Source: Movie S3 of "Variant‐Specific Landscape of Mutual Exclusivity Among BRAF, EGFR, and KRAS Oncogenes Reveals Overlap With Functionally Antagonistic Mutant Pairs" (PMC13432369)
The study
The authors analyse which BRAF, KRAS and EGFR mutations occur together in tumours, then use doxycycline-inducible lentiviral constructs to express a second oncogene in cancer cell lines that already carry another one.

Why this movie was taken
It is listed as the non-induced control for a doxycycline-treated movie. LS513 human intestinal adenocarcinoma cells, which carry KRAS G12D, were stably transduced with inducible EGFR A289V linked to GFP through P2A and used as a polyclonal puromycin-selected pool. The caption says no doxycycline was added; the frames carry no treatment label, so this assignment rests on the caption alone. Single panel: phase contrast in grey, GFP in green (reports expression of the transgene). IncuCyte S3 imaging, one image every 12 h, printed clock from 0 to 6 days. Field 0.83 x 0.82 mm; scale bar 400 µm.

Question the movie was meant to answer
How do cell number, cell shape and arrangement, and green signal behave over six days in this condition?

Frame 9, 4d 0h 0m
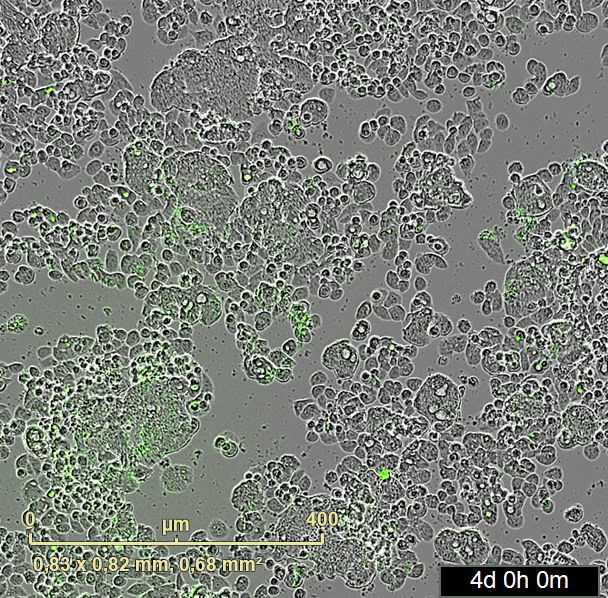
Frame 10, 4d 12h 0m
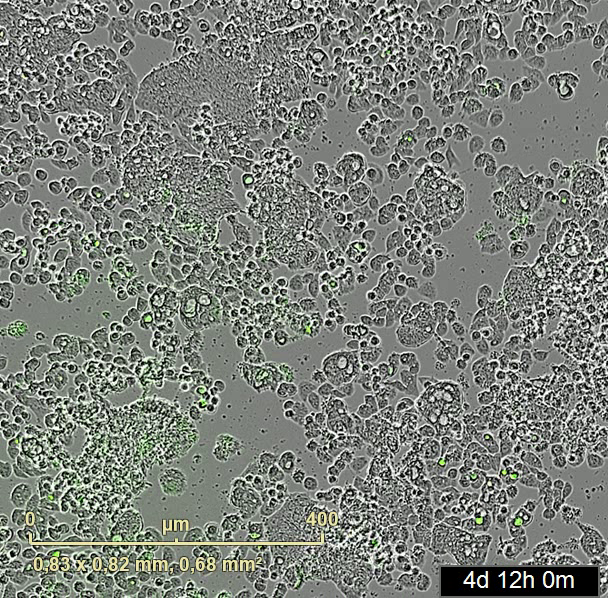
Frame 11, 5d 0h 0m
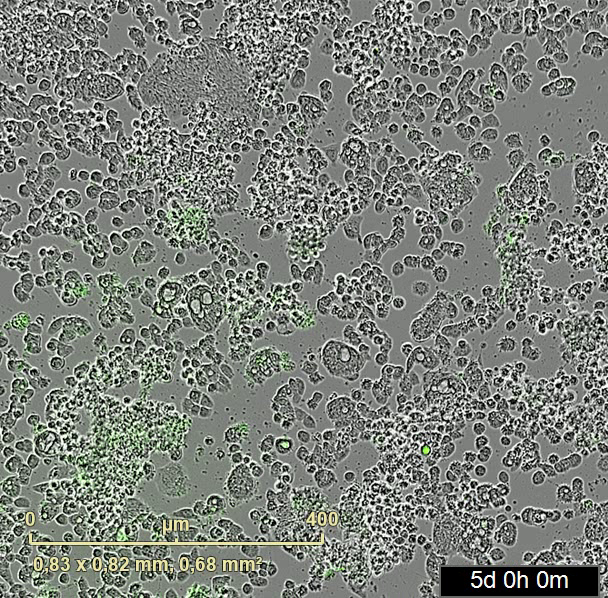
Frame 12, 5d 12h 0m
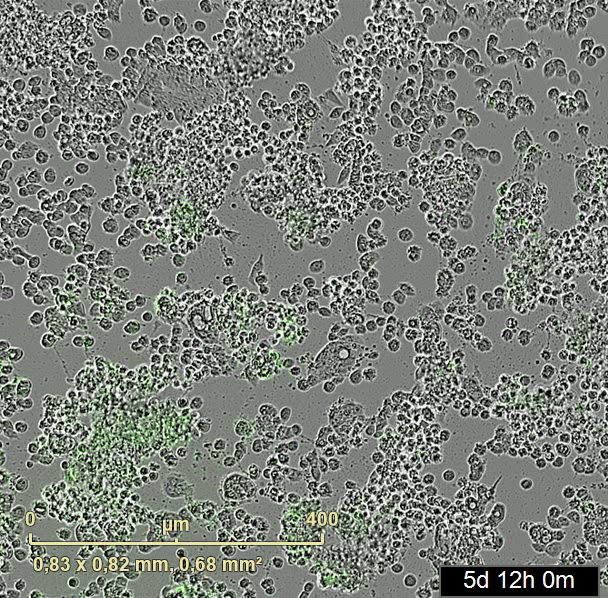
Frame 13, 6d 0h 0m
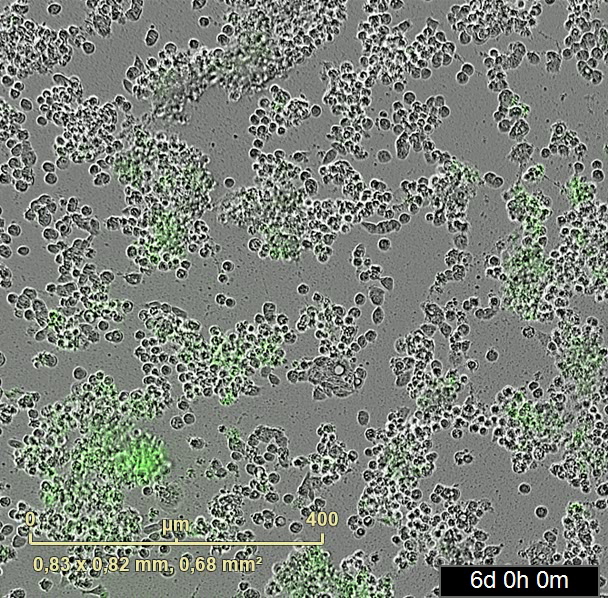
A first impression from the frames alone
Rounding is nearly field-wide within about 12 h and includes sparse cells, pointing to a shared trigger rather than local crowding. Seen: at 4.5 d the lower-right area still has flat polygonal cells and intact islands. At 5 d much of it is round or spiky cells, including isolated cells with free substrate beside them, while dense colonies turn beaded at the same time. Inference: if local crowding caused detachment, sparse cells should be spared or lag. A change reaching all cells fits better, such as depleted or acidified medium, a secreted protease or mucin, contamination, or a disturbance of the plate. Many late cells are smooth, uniform spheres like those at plating, so part of the change may be reversible de-adhesion rather than death. This matters because the movie is the non-induced control.

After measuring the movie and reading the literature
Uninduced control culture rounds up after peak coverage
In the one uninduced control movie, colon cancer cells cover most of the dish by day 4.5 and then, over about a day and a half, round up and pull apart in both crowded and thinner areas. This looks like ordinary stress of an overgrown well, although the cause was not tested.

What could not be tested comes first. The finding turns on whether isolated cells round at the same time as crowded ones. Only two to five free-standing objects per frame exist between 4 and 5.5 days, many of them debris, and their outlines show no trend. No pH, oxygen, viability or medium-transfer data exist for this well. The shared-trigger idea is therefore inference.

What is seen, in one field of one well, is a late change of state. Cells spread until they cover 86% of the field at 4.5 days; coverage then falls to 72% by day 6, in four of four quadrants. Flat cells become spiky and then round, and colonies become beaded heaps.

The speed was overstated. A texture score applied to the half of the field it was not trained on rises from 24% round patches at 4.5 days to 39%, 63% and 84% at 5, 5.5 and 6 days; freshly plated cells score 83%. The change takes about 36 hours. It is also not clearly simultaneous. One dense dome is already torn and beaded at 4.5 days. Between 4 and 5 days the dense score rises from 13% to 46% while thin areas go from 29% to 32%, though the 5-day difference alone is within error. Thin areas are level by 5.5 days. A dense-first start, which the first reader named as a refuter, is thus suggested but not proven.

Overgrowth of the whole well remains the likeliest explanation, perhaps 60%. The doxycycline well, at no more than 70% cover, does not collapse, but it differs in treatment too. Against it, the authors state media were refreshed every 48 hours, and the GFP-only uninduced well looks beaded at day 6 although it was well short of confluent at day 4. Leaky oncogene expression is unlikely: uninduced transcripts are near zero and the GFP-only well looks the same.

The paper shows the outcome without discussing it. Three of three uninduced day-6 stills look beaded, Figure 5A plots only differences, and Figure S4B stops at day 4. Uninduced cells were 18.1% annexin V positive at day 7 in a separate assay, against near-total death.

Loss of adhesion in dense cancer cultures is known, most closely from hypoxic confluent HT29 and melanoma cells, also as viable shedding and lactate-spoiled medium. What is left is one more instance. Its practical use is a caution: shrinkage and detachment, credited to induction, are also prominent in this control after day 4.5.

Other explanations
1. Local crowding or dome retraction as main cause, about 20%. For: one dense dome retracts by 4.5 d; the dense score rises first. Against: thin groups score the same by 5.5 d. With 12 h sampling, spread from dense to thin areas is not excluded.

2. One-off disturbance (medium exchange, cooling, handling), about 10%. For: a 48 h refresh could fall near day 4. Against: rounding increases for 36 h rather than recovering. S4 shows no matching event, but it is not stated to be on the same plate.

3. Contamination, under 5%. For: fine speckle at 6 d. Against: no growing organisms seen; authors state mycoplasma-free.

4. Leaky EGFR A289V toxicity, under 5%. For: authors mention leakiness and late green patches appear in this well. Against: Fig. S3D shows uninduced EGFR and GFP transcripts near zero, and S3A untreated GFP at background; the GFP-only uninduced well is also beaded.

5. Focus or imaging artefact, under 2%. Brightness is steady and single cells are in focus; lifted clumps defocus at 5.5-6 d as a consequence.

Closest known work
Nearest: PMC2150343 (opened passages). Confluent HMB-2, DX3 and HT29 cells lose adhesion under hypoxia faster than growing cells, with a preliminary conditioned-medium effect, and detach before losing viability. Same: density-dependent detachment of a culture. Differs: imposed hypoxia, hours rather than days, other lines. What is left as new is only this instance in one uninduced LS513 well.

PMC8124513 (opened passages): adherent lines including SW620 release viable floating cells; HeLa mainly at high confluence. Differs: continuous shedding.

PMC3249453 (opened passages): overgrown HT-p21-9 cultures acidify medium with lactate, and their medium kills low-density cells. Differs: viability measured, not rounding.

PMC10165398 (not opened; abstract): partial loss of adhesion triggers active rounding.

Searches returned no LS513 report of this.

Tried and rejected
Isolated-cell segmentation, tried twice: too few objects and no trend in axis ratio. The looser mask also saturated at 0.97 cover. Sphere template matching finds few late cells although it finds 84 or more at plating. Mean texture strength changes too little to date the event. The patch classifier was kept: it recognises freshly plated cells and is stable to the choice of pre-event frames, but its baseline is noisy in S4 (0.54 at 3 d). A search for field-wide collapse returned nothing relevant.

